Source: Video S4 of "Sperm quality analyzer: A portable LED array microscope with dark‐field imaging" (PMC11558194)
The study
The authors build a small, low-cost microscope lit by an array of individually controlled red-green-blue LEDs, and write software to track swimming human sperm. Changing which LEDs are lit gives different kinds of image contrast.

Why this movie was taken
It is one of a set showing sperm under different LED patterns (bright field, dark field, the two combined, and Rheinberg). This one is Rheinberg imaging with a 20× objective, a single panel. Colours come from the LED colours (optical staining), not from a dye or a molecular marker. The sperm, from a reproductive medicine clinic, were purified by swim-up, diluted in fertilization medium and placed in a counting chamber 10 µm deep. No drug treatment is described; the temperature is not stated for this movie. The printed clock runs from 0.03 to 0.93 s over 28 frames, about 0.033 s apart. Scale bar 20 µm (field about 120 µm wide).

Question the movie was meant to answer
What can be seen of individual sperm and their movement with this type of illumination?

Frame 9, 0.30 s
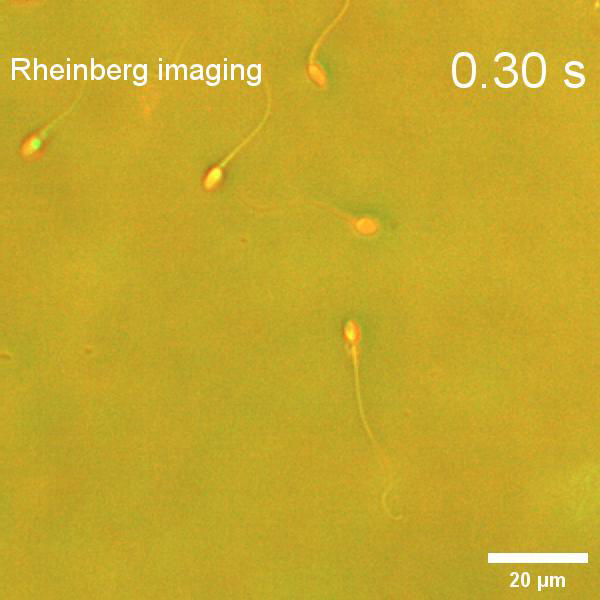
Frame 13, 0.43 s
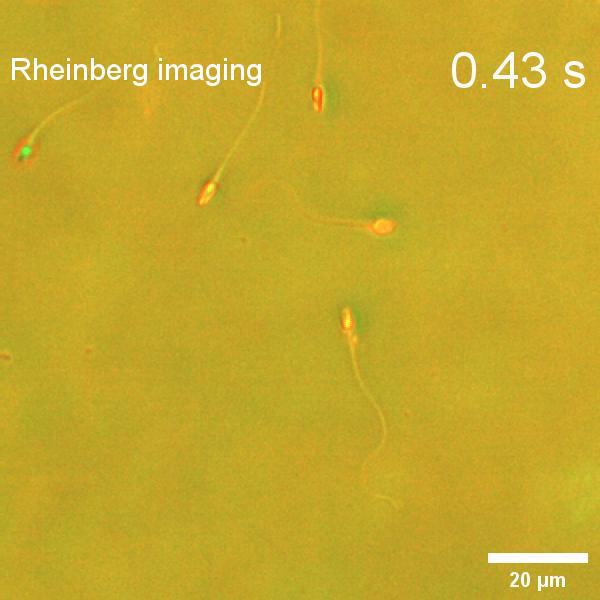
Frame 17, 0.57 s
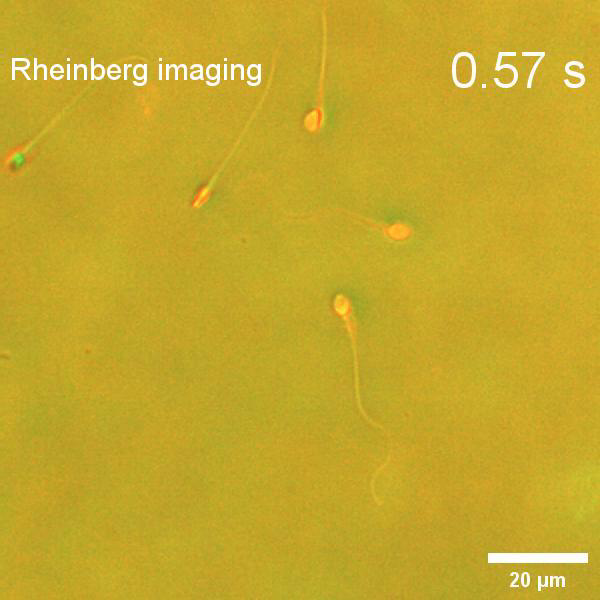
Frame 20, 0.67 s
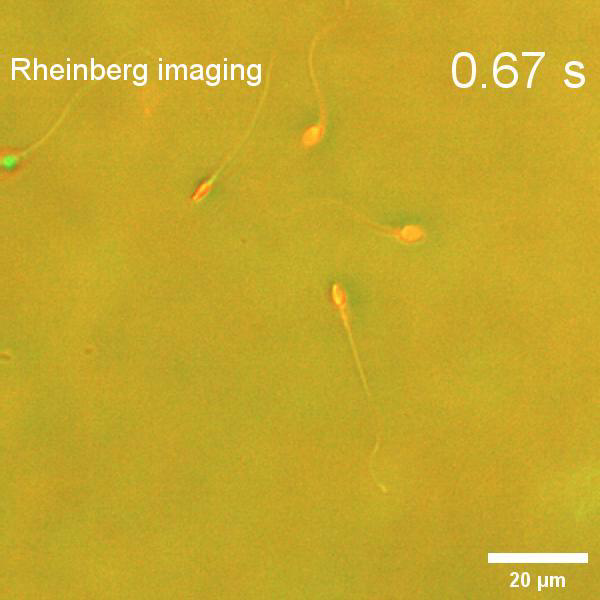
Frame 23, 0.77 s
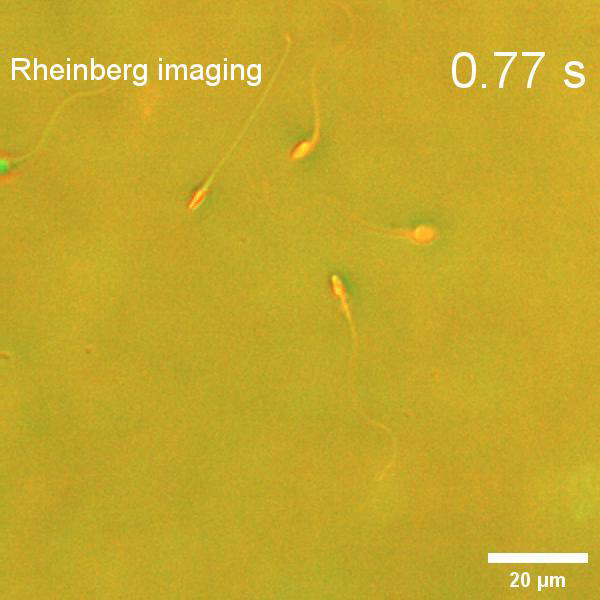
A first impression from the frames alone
The upper cell's head tilts to one side before a roll and to the other side after it, as a fixed neck bend carried round by roll would. Seen: the head is angled to one side of its tail at about 0.23-0.40 s (clearest at 0.30-0.33 s). It looks edge-on at 0.43-0.47 s and broad at 0.57-0.63 s. From 0.67 to 0.93 s it is angled to the opposite side in every frame, with a smaller swing on top. The earlier notes read this tilt as yaw balancing tail force. Pure beat yaw should average near zero over several beats, but here each episode has a lasting one-sided bias. Inference: the cell may carry a standing bend or an unusually compliant neck, and a half turn of roll flips the projected side. The right-hand central cell beats at a similar rate with hardly any visible head swing, so the large angle belongs to this cell rather than to flagellated swimming in general. A slow change in mean tail curvature could look alike.

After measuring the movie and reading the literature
A sperm's tilted head flips sides while rolling
In one of four measured sperm, filmed for about one turn, the head stays tilted to one side of the tail for several beats and the side reverses as the cell rolls, as a bend belonging to the cell would; whether that bend is fixed was not tested.

A human sperm head is a flattened paddle, so its outline shows roll: broad face-on, narrow edge-on. What could not be tested comes first. One cell was filmed for about one turn in two dimensions at 30 frames per second, and no immobilised or 3D view exists, so a fixed neck bend cannot be shown.

What is seen: the upper cell, 1 of 4 measured, passes edge-on, broad, edge-on, broad, edge-on in about 0.8 s. By hand its head-to-midpiece angle averages +20 degrees in frames 1-3, -35 in 7-12, near zero in 13-15, then +19 to +25, with 9 of 9 late frames on one side. Averaging over about one beat does not remove it. Twelve automatic settings all give 6 of 6 negative frames in 5-10, and 11 to 13 of 13 positive in 16-28. The first reader's observation stands. The tilt in frames 1-3 and the time of the second crossing are less secure.

A once-per-turn curve fits (R2 0.84) and a twice-per-turn curve does not (0.01). Smooth random series reach that fit with P=0.007, but I chose the phase by eye, so this is only a guide. The tail meets opposite edges of the head in the two broad views. The lower cell is a good roll control: its neck droplet changes sides and back, yet its head-tail angle averages -1 degree. The right cell does not roll and was badly segmented; the left shows a small bias by one measure.

One expected sign failed. A rigid bend should shorten the head image at both crossings; it does so at only one, and head length is unrelated to tilt (r=0.01). The tail just behind the neck also bends in the same sense for part of the time.

I therefore hold that an asymmetry of this cell is carried round by roll (about 78%), divided almost evenly between a standing neck bend and a one-sided beat with neck kinking. Nearest is the one-sided kink of about 45 degrees in bovine sperm (PMC8217517); simulations predict head precession from asymmetric beats (PMC11809349). In holography of human sperm the mean tail shape is nearly parallel to the head (PMC8249298). What is left as new is one live human cell.

The source paper's Fig. 3d shows the first frame and follows another cell; the passages read do not mention roll or neck angle. The supplement's pictures could not be opened, and the 10x movies do not resolve the neck.

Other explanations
1. One-sided flagellar beat with neck kinking or head precession, also carried round by roll (about 38%). For: turn of the next 3.6 um of tail runs in the same bending sense as the neck (hand angle against tail turn r=-0.55, same sense by sign convention; +13 deg in frames 9-15, -12 in 20-23). Against: tail turn is only -3 to +6 deg in frames 5-8, 16-19 and 24-28 while the tilt persists; and across 12 settings using automatic angles r is -0.29 to +0.11, so the link is weak and method-dependent. Not separable here.
2. Slow change in mean bend without a causal link to roll (about 12%). For: a single turn, and smooth random series often fit moderately (median R2 0.37); the second crossing time is uncertain. Against: opposite insertion edges at the two broad views; drift R2 0.23.
3. Ordinary beat yaw (about 5%). Beat-like swing is present (9.6-11.8 Hz, a check, possibly aliased) but three-frame means stay one-sided for 6 to 13 frames.
4. Aliasing of a beat near 30 Hz (about 3%). Against: strong fast swing is seen on top of the slow change, and outline and colour follow the slow cycle.
5. Optical or compression artefact (about 2%). Fringes do shift the automatic outline, but the tilt is plain in raw frames.

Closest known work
Nearest: PMC8217517 (opened). Bovine sperm: tail bends biased to one side of the head (0 of 248 sharply right), head kinks the same way with the angle changing about 45 deg, roll proposed to keep swimming forward. Same: one-sided neck angle of similar size. Differs: there the kink follows the beat, mainly in fixed or frozen bovine cells. Left as new: only that in 1 live human cell a tilt that survives beat-averaging is followed through about 1 roll.
PMC11809349 (opened): simulated asymmetric beats give head tilt and precession while swimming stays progressive.
PMC8249298 (opened): human sperm roll at 7.8 +/- 2.7 turns/s (n=14) with mean tail shape nearly parallel to the head; this cell is tilted and slower.
PMC4354980 (opened): in mouse sperm, rolling reverses the lateral bias of the path.
PMC10729817 (opened): human head rotation in 4D; a particle on the neck changes sides with rotation, as the lower cell's droplet does here.
PMC12901780: opening of abstract only.

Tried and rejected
Against my reading: head length against tilt size r=0.01, and no shortening at the second crossing; frames 1-3 lose their tilt at the highest threshold; hand and automatic signs disagree in frames 11-14; tail next to the neck shares the bend for part of the time. My earlier use of foreshortening as support is withdrawn.
Method failures: automatic long axis unreliable for broad or short heads, so replaced; first parameter sweep crashed after one setting that gave weak late tilt, +9 and -2 deg; rerun completely, with 2 failed frames dropped at that threshold.
Controls: right cell is not a clean control; it stays broad throughout, so cannot test roll, and its automatic mean is -20 deg, SD 17, with the midpiece in the mask, so a one-sided angle there is not excluded. Left cell: automatic angles usable only from frame 10; long-axis angle mostly near zero, but the centroid-to-neck angle is about +5 to +15 deg (one +26) in those frames, a small one-sided bias by the same measure; it gives no full turn. 10x bright-field cells too small.

